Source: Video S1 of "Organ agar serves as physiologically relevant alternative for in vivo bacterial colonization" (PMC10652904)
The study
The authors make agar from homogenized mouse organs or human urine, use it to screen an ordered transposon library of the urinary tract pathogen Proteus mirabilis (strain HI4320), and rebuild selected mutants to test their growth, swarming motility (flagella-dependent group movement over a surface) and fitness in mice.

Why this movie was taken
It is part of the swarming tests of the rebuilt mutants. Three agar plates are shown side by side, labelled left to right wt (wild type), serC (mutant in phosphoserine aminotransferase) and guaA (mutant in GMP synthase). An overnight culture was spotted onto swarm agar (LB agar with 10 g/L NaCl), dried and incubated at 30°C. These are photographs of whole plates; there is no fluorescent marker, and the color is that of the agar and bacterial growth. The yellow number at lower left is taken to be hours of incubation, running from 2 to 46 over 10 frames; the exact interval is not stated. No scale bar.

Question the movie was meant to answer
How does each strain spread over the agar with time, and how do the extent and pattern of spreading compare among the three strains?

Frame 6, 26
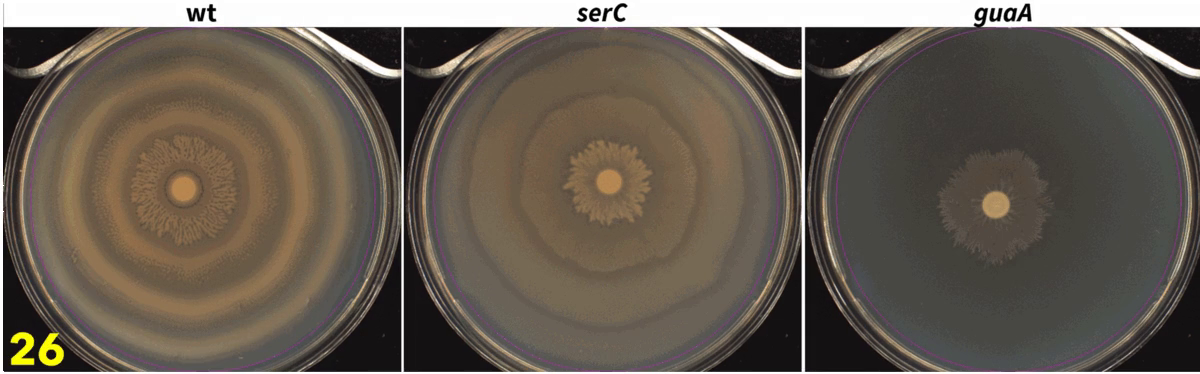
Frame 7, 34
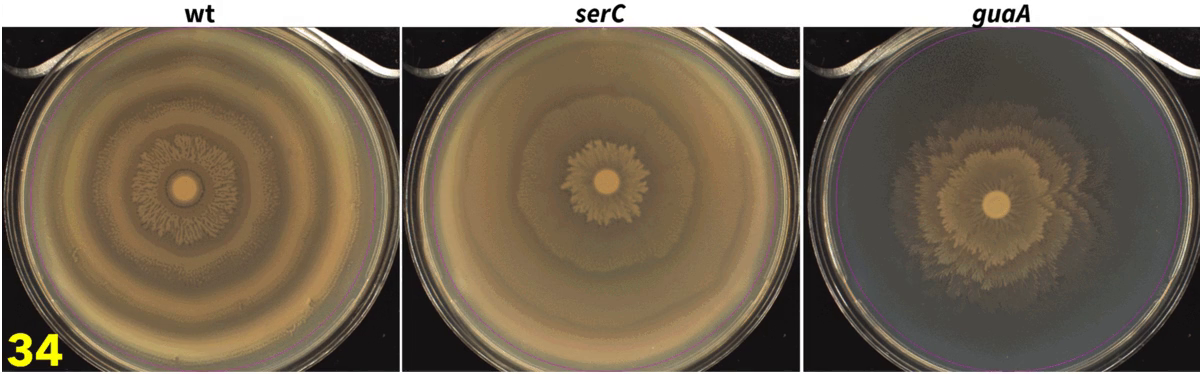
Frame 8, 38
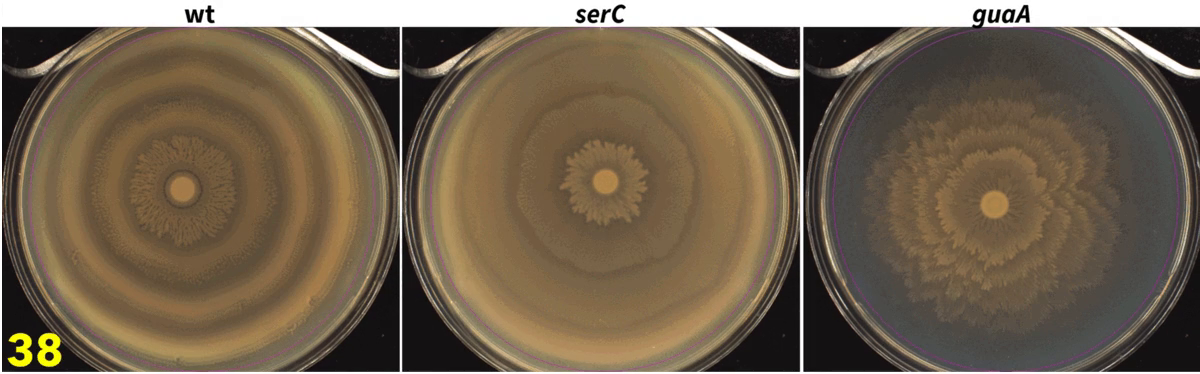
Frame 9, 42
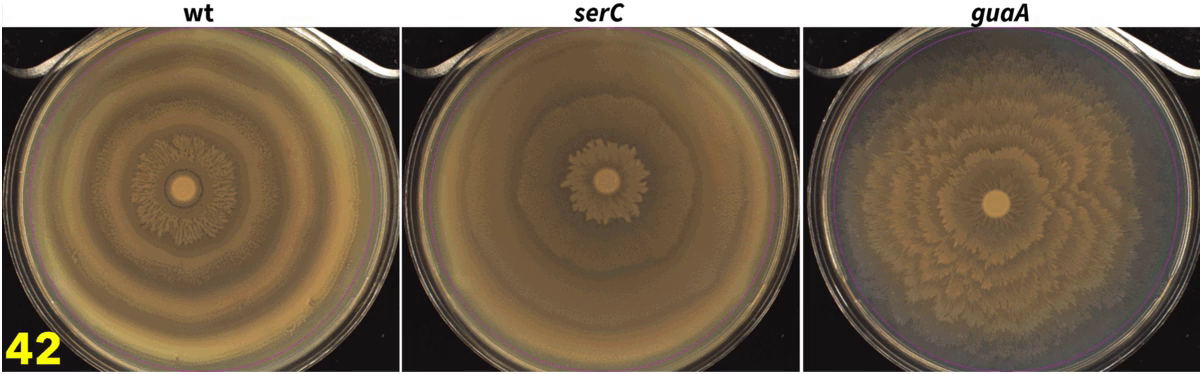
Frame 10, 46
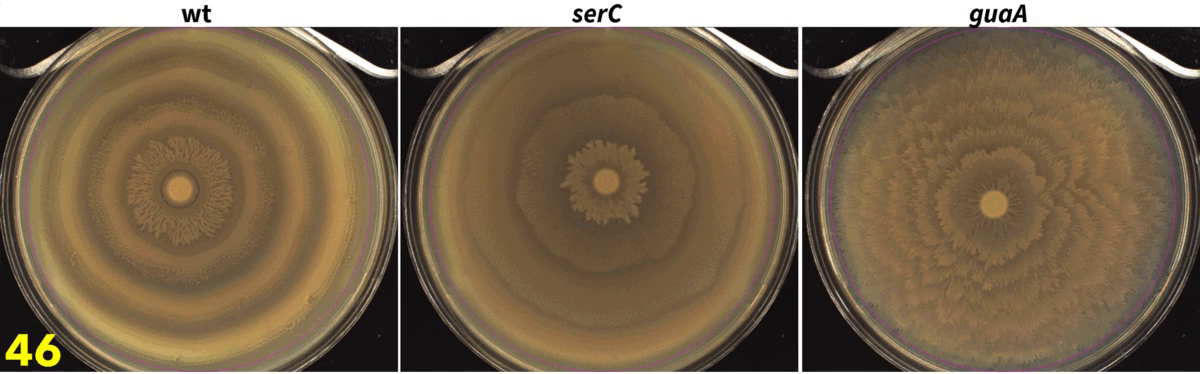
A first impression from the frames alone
The guaA swarm carries a radial seam of nested, closely spaced chevrons on one flank. Seen: by 34 h one flank of the guaA swarm shows stacked short V-shaped or wavy ridges, while the opposite flank has broader scalloped arcs. The disturbed zone stays at the same angle and gains new outer ridges through 46 h, so each new cycle seems to inherit the defect. The notes mention lobes and clefts, but not this directional, propagating seam. Inference: neighbouring sectors may be cycling out of phase and colliding along a line. Alternatively, the sector may descend from a variant or suppressor lineage, or lie on agar with different wetness. An inherited phase offset would mean the swarm clock is carried locally by the front rather than set for the whole colony.

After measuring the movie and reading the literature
One notch passed from ring to ring
On the one guaA plate filmed, a dent that appeared in the swarm edge between 26 and 34 h was copied into successive rings as nested V shapes along one radius and became shallower, while the rings on either side stayed in step; what caused the dent is untested.

What is not known comes first: why the dent formed was not tested, and there is only one filmed guaA plate. Proteus mirabilis spreads in bursts and leaves a terrace wherever the front pauses. On this plate, along one radius on the side away from serC, the terraces bend inward as nested Vs. That observation is real. At 42 and 46 h the V is present in 5 of 5 radial bands, which none of 60 overlapping test angles elsewhere on the plate matches. The wt and serC plates have no V at that angle. A weaker cleft near -118 degrees spans 3-4 of 5 bands; the other clefts are patchier, and are no stronger than the roughness of wt and serC.

Timing was measured against local flanks with the same statistic at every angle. At 26 h the site is ordinary: 14-24 dents elsewhere are as large. At 34 h it trails by 13-14 px, at 38 h by about 10 px and at 42 h by 6-10 px, the largest lag on the plate at all but the lowest 34 h threshold. The mean lag across the seam falls from about 11 to 8-9 to 5-6 px. Low thresholds lose the seam, and the highest threshold at 42 h shows no further fall, so the healing is likely but not exact. The first reader was right that new outer ridges keep the defect; they keep it in weakening form.

The offset-clock idea is mostly not supported. Outside the seam the rings on the two sides lie within about 4 px and show near-equal cycle counts, which meets the reader's own refuting condition for the broad sectors. Inside the narrow 0-20 degree zone the count differs by up to half a cycle. That may be a brief local slip, but a late front draws the same picture.

I prefer a local delay between 26 and 34 h that later terraces copied. Growing the 26 h outline at constant speed predicts a notch of about 1 px, so the delay was new, not inherited from the first terrace. A chance stall and a flaw in the agar are both open; no flaw is visible in frames 1-6. A variant lineage is less likely because no widening or differently colored sector is seen.

The paper shows the odd guaA swarm (Fig. 5B, Fig. S6) without mentioning a seam. In two other guaA photographs petals or arcs are present but no matching dominant seam. The nearest known result is the healing kink behind obstacles in phage fronts (PMC4690605). What remains new is small: one such dent recorded in the terraces of one Proteus swarm.

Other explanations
1. Local agar dryness, scratch or debris (one form of the delay above): about 30%. For: the delay arises after 26 h, at one spot, and then shrinks, as behind an obstacle; only this site spans 5 of 5 bands. Against: no mark seen there in frames 1-6, at low resolution.
2. Sectors cycling out of phase and colliding as the main cause: about 12%. For: up to half a cycle more or fewer rings within 0-20 deg and forked ridges. Against: broad flanks in step; forks also at other rough angles; a late front gives the same picture.
3. Variant or suppressor lineage: about 5%. Against: no widening sector and no color difference seen; not genotyped.
4. Fixed plate, light or camera orientation effect: about 3%. Against: absent at this angle on wt and serC and not seen in the Fig. S6B guaA photograph.
The remaining 10% is undecided.

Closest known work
PMC4690605 (opened), nearest in mechanism: an obstacle leaves a kink in an expanding phage T7 front that persists and slowly heals. Same: a long-lived, shrinking dent. Differs: phage, known obstacle, no terraces. Left as new: a similar dent recorded in several terraces of one Proteus guaA swarm, with cause unknown.
PMC10652904 (opened): same movie and strain; unusual guaA pattern reported, not the seam.
PMC6513619 (opened): local pinning of colony fronts on rough surfaces; no rings.
PMC3248392 (opened): Proteus streams behind the front; different phenomenon.
PMC6682164 (opened): self swarms merge, different strains form boundaries; not about clock phase.
PMC9478170 (opened): review of swarm cycles; no seam in passages read.
Rauprich 1996 on Proteus periodicity (cited in PMC3248392) was not found by search, so earlier description is not excluded.

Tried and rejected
My earlier claim that the seam starts from dents already present at 26 h: rejected, since those dents are no larger than many others. My earlier claim that all the weaker clefts pass from terrace to terrace: narrowed; only -118 deg does so in 3-4 of 5 bands, and -55 deg is present in 1. Red-minus-blue front detection failed at 26 h. The phase map finds dislocations at several rough angles and cannot separate clock offset from front lag. Constant-speed growth of the 26 h outline, or with a narrow deep cleft added, gave about 1 px. Replicate photographs could only be judged by eye.

